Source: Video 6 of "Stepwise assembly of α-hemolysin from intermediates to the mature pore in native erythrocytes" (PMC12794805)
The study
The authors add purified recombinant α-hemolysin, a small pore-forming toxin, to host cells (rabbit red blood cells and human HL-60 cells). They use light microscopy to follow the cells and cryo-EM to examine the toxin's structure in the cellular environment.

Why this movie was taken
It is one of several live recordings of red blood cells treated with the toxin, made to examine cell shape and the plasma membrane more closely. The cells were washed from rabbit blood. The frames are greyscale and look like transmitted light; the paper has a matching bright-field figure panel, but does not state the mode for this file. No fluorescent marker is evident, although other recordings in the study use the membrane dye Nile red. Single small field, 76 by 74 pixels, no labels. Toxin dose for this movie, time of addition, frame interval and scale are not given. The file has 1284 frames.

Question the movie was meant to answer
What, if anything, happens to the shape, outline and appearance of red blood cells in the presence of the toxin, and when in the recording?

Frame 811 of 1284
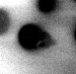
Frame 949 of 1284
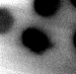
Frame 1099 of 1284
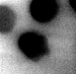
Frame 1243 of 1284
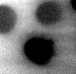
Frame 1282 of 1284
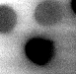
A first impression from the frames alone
Dark round cell pales evenly and ever more slowly while keeping its outline. Seen: the disc is saturated dark at 1172, mottled dark at 1208, grey at 1243 and paler at 1282, with no bright tear or visible plume, while the grey cell to the side hardly changes. Established: haemoglobin is too wide for the α-hemolysin pore. Inference: haemoglobin is leaving through a larger but small membrane hole. Gradual, even loss suggests that exit through the hole, not mixing inside the cell, limits the rate, and the slowing could reflect a falling gradient or resealing.

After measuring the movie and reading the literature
A toxin-treated red cell fades to a ghost
Near the end of the recording one round toxin-treated red blood cell fades almost evenly from black to grey while staying whole, as one cell in each of two companion movies also does. This is best read as ordinary loss of haemoglobin (hemolysis).

No untreated bright-field recording exists, so the toxin as cause in these particular cells is inferred, not tested. In the paper's bulk assay untreated cells barely change over 24.5 minutes while 0.1 uM toxin clears the suspension (Data S2).

What is seen is sound. In Video 6, 1 of 4 cells in view goes from black to a grey level of 77 by frame 1282. Two dark neighbours stay black and the grey left cell gains only about 15 levels, so a brightness or whole-field focus change cannot explain it. The disc is nearly even as it fades.

Three details need correcting. The display clips the cell to zero until about frame 1195, so the true onset is hidden. Slowing is not established in this clip, where a straight line fits the deficit about as well as an exponential. The outline is not strictly kept: radius dips 14% and recovers, only partly explained by a clipping simulation.

One cell in Video 5 and one in Video 4 pale in the same way, so 3 cells in 3 bright-field movies. Both unclipped cells follow an exponential in log transmission (R2 0.992-0.997). One of the three was followed to an outline-only ghost. Haemoglobin loss from an unburst cell is therefore the best explanation (about 92%).

Some measurements went against my first reading. Two of three cells moved on their own as paling began, by up to 9.4 and 6.5 pixels relative to a neighbour, the largest such moves in their tracked records; the Video 6 cell did not (at most 1.8). This may be recoil from a jet, detachment or shape change, and removes any general claim of a gentle, jet-free leak. Fitted end points also disagree: slightly below zero in Video 5 and above zero in Video 4, so neither complete emptying nor resealing is shown.

The proposed mechanism is only partly supported. Since the pore is known to be too narrow for haemoglobin, a secondary defect is expected, but an even disc does not identify one small hole: mixing inside the cell is much faster than any slow leak (my estimate). Hole size cannot be calculated without frame interval, scale and linear intensities.

The source paper reports hemolysis in bulk, in confocal and in EM, and uses these movies for protrusion and fragmentation. I found no account of single cells paling. The nearest opened paper, PMC10097772, already describes swelling, contraction, onset motion and fading to an intact ghost after electroporation. What remains new is a small example with this toxin: ordinary hemolysis.

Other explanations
1. Focus or height change alone, about 4%. For: in Video 6 edges soften (0.21 to 0.16) and size dips, then both recover. Against: the cell stays pale when edges re-sharpen; Video 5 ends as a rimmed ghost.
2. Illumination or display change alone, about 1%. For: some background brightening in Video 6. Against: a Video 4 background patch is flat (225-235) and dark neighbours steady.
3. Swelling or flattening without haemoglobin loss, about 1%. Against: projected area ends near its start in Video 6.
4. Lysis driven by light rather than toxin, about 2%. Untested; no untreated movie. Bulk untreated cells barely lyse.
5. Brief jet at onset followed by slower leakage: a variant of hemolysis, about 40%. For: self-displacement at onset in 2 of 3 cells, and the background on the side Video 5's cell moves away from drops from about 147 to 141. Against: no displacement in Video 6; change maps show no compact plume. It could also be cells detaching or changing shape.
6. Resealing, about 7%. For: Video 4 plateau +0.12. Against: Video 5 end point below zero; Video 6 plateau unconstrained.

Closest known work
Nearest: PMC10097772 (opened), electroporated red cells. Same: spherical swelling, reduced projected area, gradual haemoglobin loss, intact ghost, and self-propelled motion at onset (comparable with displacement in 2 of 3 cells here). It notes release may be through one or many holes. Differs: electroporation, about 1.5 s, visible jets. Left as new: only that single rabbit cells in α-hemolysin recordings do this too, in 3 cells with unknown timing.

PMC5666378 (opened): same toxin, rabbit erythrocytes, bulk haemoglobin assay; no single-cell fading in passages read.
PMC11987960 (opened): surfactant hemolysis by suspension spectra; not single-cell traces.
PMC8778525 (not opened; abstract): E. coli hemolysin, swelling and lysis; different toxin.
Heedman 1958 and Marsden 1981/1995: single-cell hemolysis and jets, known only as cited in PMC10097772.

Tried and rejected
- 'No recoil' as a general statement: true in Video 6 only; contradicted in Videos 4 and 5.
- 'Empties completely': narrowed; the Video 5 background is uneven and the Video 4 fit has a positive plateau.
- Resealing plateau in Video 6: unconstrained.
- Plume search: change maps are dominated by drift and uneven background; neither shown nor excluded.
- Shrinkage as a general sign of lysis: seen in Video 6 only, not in Video 5; Video 4 radius too noisy as the cell leaves the frame.
- Clipping simulation: explains part of the Video 6 dip, not its recovery.
- First radius script gave no output, rerun in a check. Video 5 radius fits fail after about frame 465.
- Video 4 upper-left disappearance (457-490): blurs before fading, so defocus and lysis are mixed; not counted.
- Video 6 left cell as a finished ghost: grey level varies with position, not usable.

